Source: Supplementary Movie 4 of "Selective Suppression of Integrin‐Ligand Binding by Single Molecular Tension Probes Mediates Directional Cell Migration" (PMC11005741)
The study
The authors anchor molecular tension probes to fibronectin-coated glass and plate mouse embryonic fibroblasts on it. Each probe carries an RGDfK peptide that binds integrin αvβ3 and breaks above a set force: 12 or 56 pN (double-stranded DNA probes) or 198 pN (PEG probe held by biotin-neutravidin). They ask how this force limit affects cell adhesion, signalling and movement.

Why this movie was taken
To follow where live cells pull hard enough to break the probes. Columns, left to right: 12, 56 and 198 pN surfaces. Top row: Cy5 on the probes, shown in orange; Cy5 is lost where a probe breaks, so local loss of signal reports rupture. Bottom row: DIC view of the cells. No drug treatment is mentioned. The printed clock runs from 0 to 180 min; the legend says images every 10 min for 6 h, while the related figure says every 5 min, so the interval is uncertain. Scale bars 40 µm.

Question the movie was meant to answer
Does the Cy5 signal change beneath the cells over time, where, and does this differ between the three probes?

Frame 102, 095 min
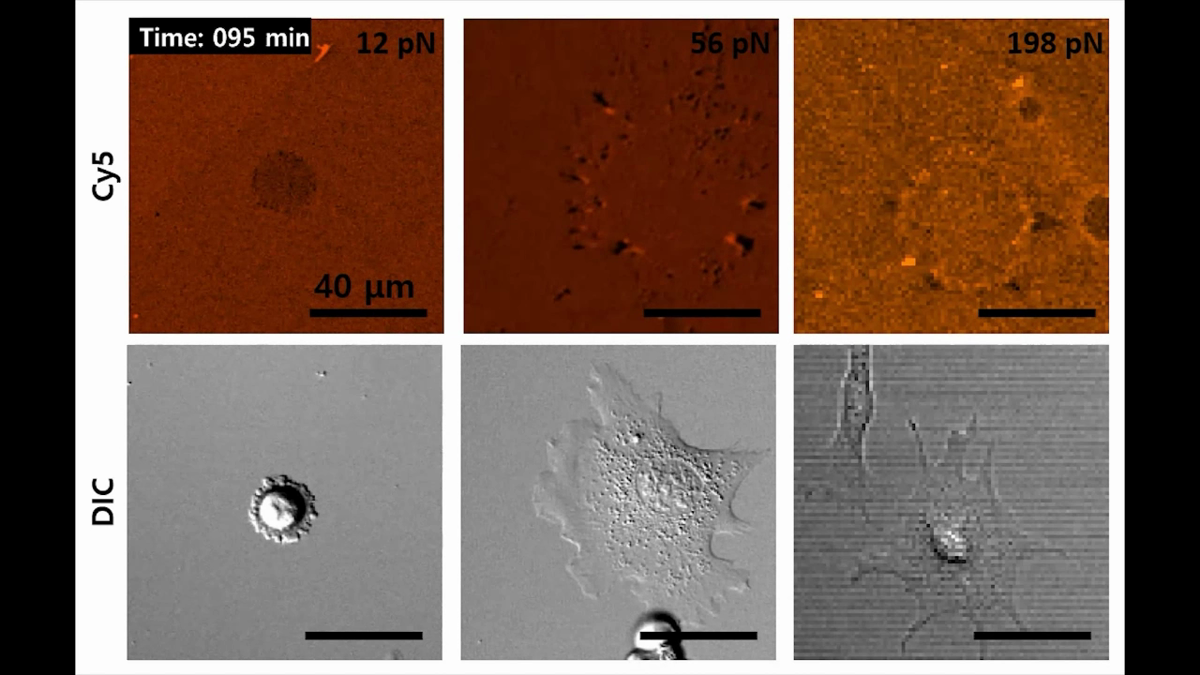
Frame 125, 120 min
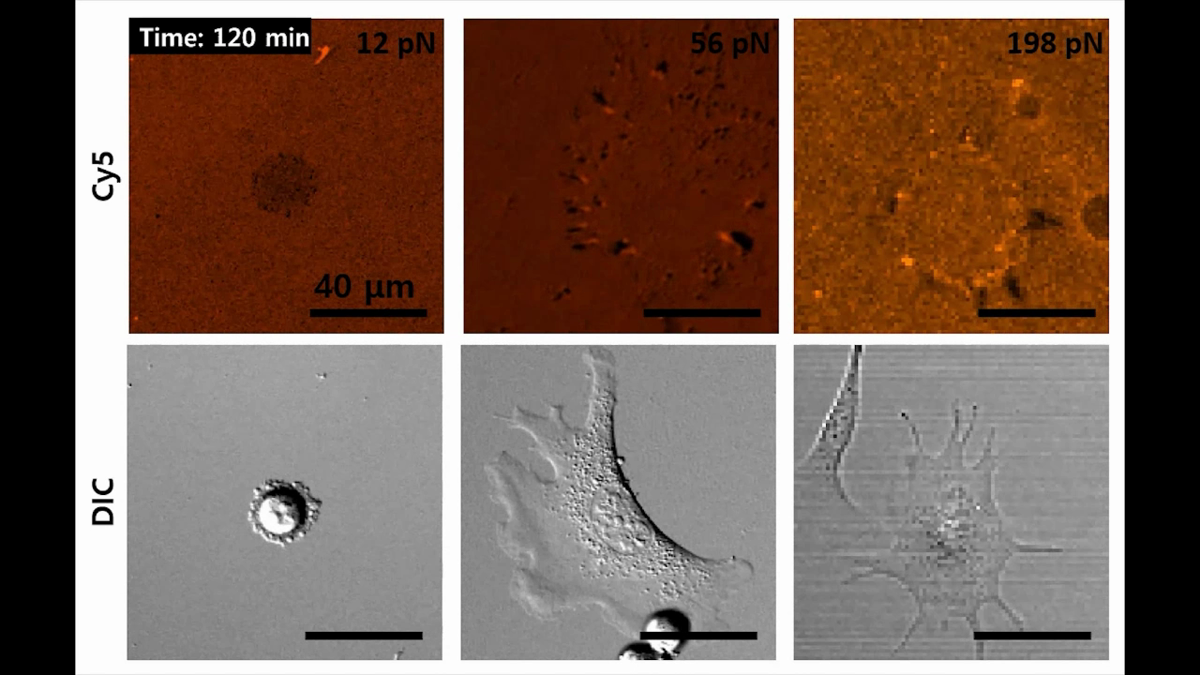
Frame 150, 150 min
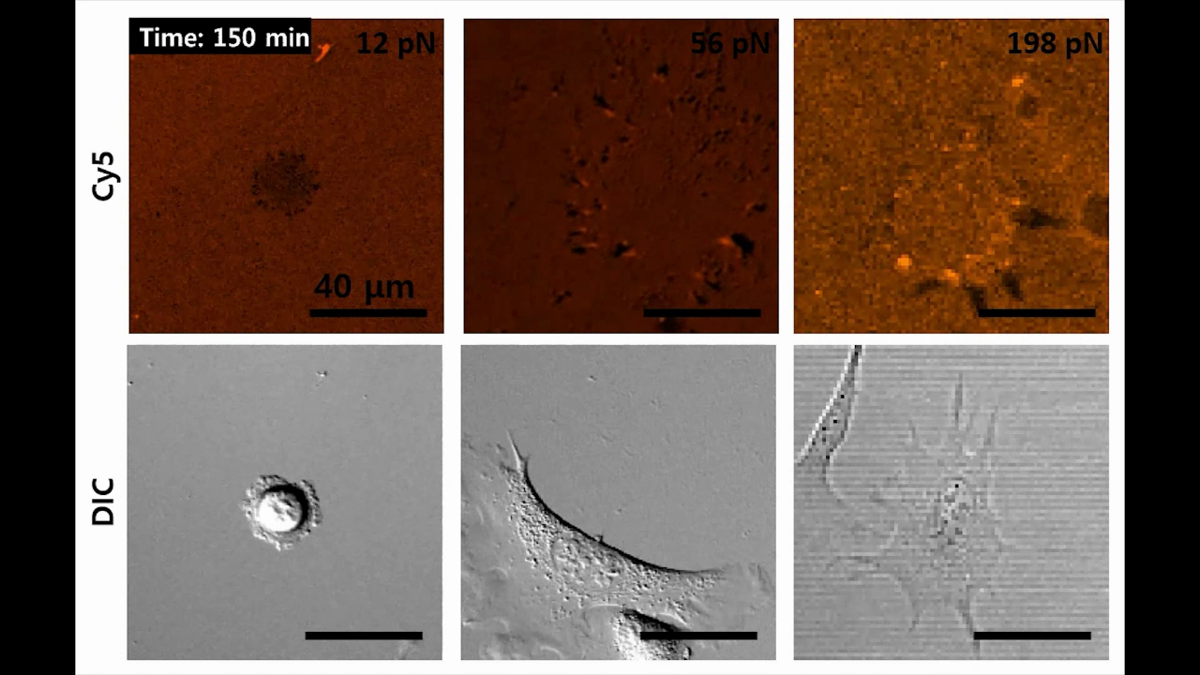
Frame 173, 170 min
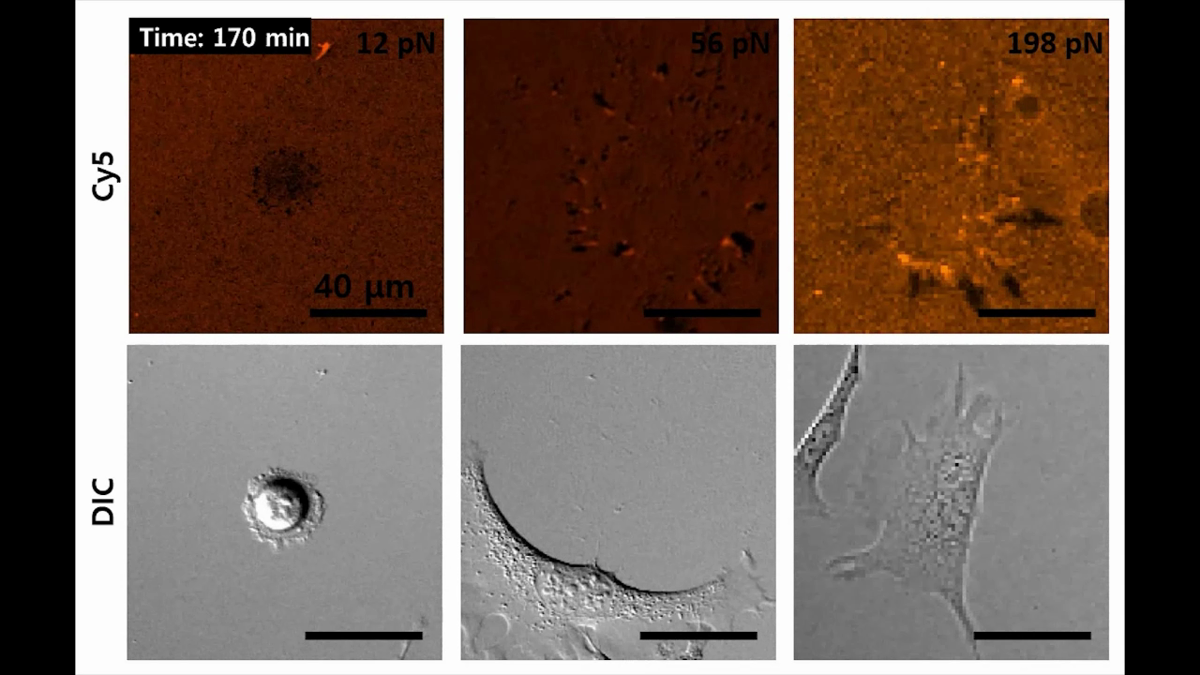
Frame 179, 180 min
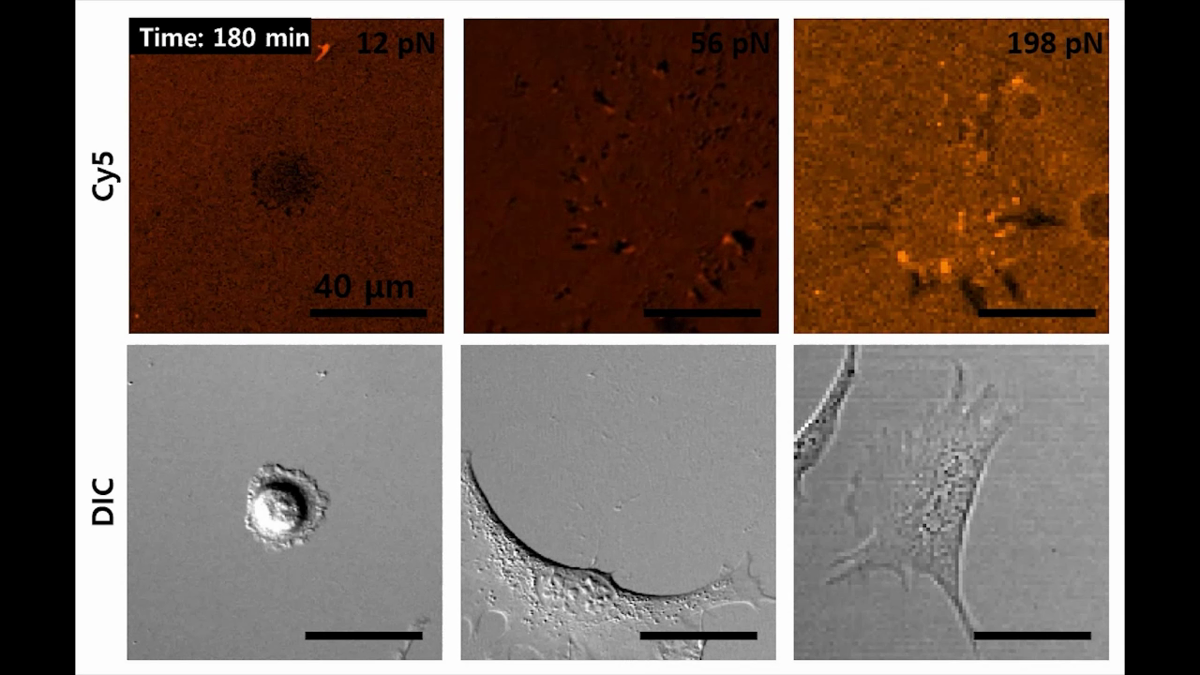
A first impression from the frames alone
Cy5 accumulates just inward of the rupture marks, forming a near-continuous ring at 198 pN that later breaks into compact spots. Frames: from about 75-95 min many Cy5-poor marks gain a bright flank facing the cell centre. At 198 pN the flanks join into a thin arc around the cell body (about 100-125 min), then coarsen into separate bright spots beside the lower margin (135-180 min). The bright side follows the cell centre on opposite flanks, so one-directional image shading is unlikely. Simple rupture predicts loss only, because freed Cy5 should diffuse away or enter the cell. Known: fibroblasts can move fibronectin centripetally through integrins and can internalise ligands. Inference: probe or probe-bearing fibronectin is being dragged inward and collected, so part of the Cy5 loss may be matrix remodelling rather than probe failure. The ring-to-spots change could mark a step from transport to clustering or uptake.

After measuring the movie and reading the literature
Cells may drag the force-sensor layer inward
Beneath one fibroblast on each of two force-sensor surfaces, dark marks gain a bright flank facing the cell centre, which slid inward at some marks and stayed on the glass where the cell withdrew, so some dark marks may be dragged coating rather than broken sensors.

What cannot be tested comes first: no file images fibronectin, antibody or neutravidin beside Cy5, so which layer moves is inferred. The evidence is one main cell per surface, and no other movie opened carries the Cy5 probe.

The movie is meant to show where fibroblasts break molecular force sensors; a dark Cy5 mark is read as rupture. The first reader noticed bright flanks facing the cell centre. They are real. At 56 pN, 27 of 33 partners point within 60° of the centre (33 of 46 late), and a fixed image direction explains them poorly. At 198 pN a near-continuous arc covers 89-95% of lower and right sectors in frames 110-119, and its radius falls, unevenly, from about 22 to 15 µm. Its upper and left parts are weak, its coarsening is gradual, and one late spot grew on a speck present from the start.

Two results point to dragging. A bright edge slides inward as the dark zone widens in 3 of 6 kymographs, about 14 µm at one 198 pN mark. And 3 of 3 measured bright sites on glass vacated by the 56 pN cell persist, which argues against autofluorescence and uptake there, though membrane remnants are possible.

Several results limit this. In the other 3 of 6 kymographs the flank barely moves, and at 198R loss is about five times gain. The automatic 198 pN direction test favoured a fixed direction at frame 160 (0.51 against 0.28), with static specks included. Whole-box gain and loss are close at 198 pN (0.036 and 0.034 at frame 158) but the box cuts off some dark area; at 56 pN gain stays below loss; at 12 pN there is loss without gain, under a cell that barely spreads. True Cy5 loss very likely coexists with dragging.

The best explanation is that these two cells pull probe-bearing coating toward themselves. Fibronectin is adsorbed to the glass with antibody, neutravidin and probe stacked on it. Cells are known to rearrange adsorbed fibronectin into dark zones and bright fibrils within 2.5 h (PMC3090403), and MEFs do so through inward-moving adhesions.

Figure 3B, C and F and the Movie 4 still contain the feature, but the passages read treat the change as rupture, and Supplementary Figure 5 draws dark marks only. What is new is the setting: in these two cells, some dark marks may partly report a slipping anchor. Imaging the layers separately, or anchoring them covalently, would decide it.

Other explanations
1. Fixed-direction shading, drift dipoles or sharpening (about 7% as main cause). Against: at 56 pN 27 of 33 face the centre, 0.67 vs 0.21; the 198R front travels about 14 µm, while drift is 5 px or less, about 2 µm per axis. For: relief-like debris at 56 pN from frame 1 and the 198 pN frame-160 result, fixed 0.51 vs centre 0.28.
2. Ruptured Cy5 strand held by integrin and carried inward or internalised (about 13%). For: inward motion, and loss larger than gain in single marks. Against: 3 of 3 bright sites persist on vacated 56 pN glass, though membrane left behind could mimic that. At 198 pN uptake was not tested.
3. Autofluorescence, focus or cell thickness (about 2%). Against: bright sites persist without the cell; none under the thick 12 pN cell.
4. Bleaching or contrast change (about 3%). Whole-panel bleaching is large (56 pN median R 138 to 55) and can inflate late contrast, so rising values are not read as growth; cell-free boxes gain little except 198 pN at frame 183.
5. Recapture of freed probe on inner sites: would be expected to give a diffuse halo; not excluded.

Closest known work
PMC3090403 (opened, passages read): nearest. After 2.5 h cells rearrange adsorbed fibronectin, leaving black areas from removed substrate-bound fibronectin, mostly at focal adhesions, and bright fibrillar areas from incorporation of what was removed; ability depends on surface chemistry. Same dark/bright sign and time scale. Differs: fixed immunofluorescence, no force probe, no time course of a mark.
PMC7360794 (opened, passages read): MEFs on adsorbed fibronectin; adhesions form peripherally and move centripetally while pulling the layer into fibrils, citing Avnur and Geiger 1981 and Pankov 2000. Differs: no tension probe. It reports that light inhibits fibrillogenesis.
PMC10360067 (opened, passages read): biotin-streptavidin-tethered DNA probes lost over time (over 75% in 48 h) on hydrogel, hence covalent anchoring. Differs: no inward pile-up.
PMC11610648 (search abstract only, not opened): probe degradation limits imaging.
LEFT AS NEW: the same dark/bright remodelling pattern seen live in a tension-probe rupture readout, in one 56 pN and one 198 pN cell. The searches were few and openly licensed papers only.

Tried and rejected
Automatic pair direction at 198 pN: unreliable and at frame 160 against the claim. First ring measurement was unregistered, with 3-22% false positive sectors in blank area after the first frames; repeated after drift correction. A check used a wrong pixel size (0.39); its positions and line sums are used only for comparison, distances come from a check. Gain-equals-loss for single marks: rejected; kept only as an approximate whole-box sum. Universal inward sliding: rejected, 3 of 6 lines. One-step ring-to-spots switch: rejected, coarsening is gradual and one spot was pre-seeded. Movies 3 and 6 viewed for displaced fibronectin: not decidable at that brightness and resolution. Not run: threshold sensitivity of the balance, an automatic cell-mask count of persisting pairs, persistence at 198 pN.

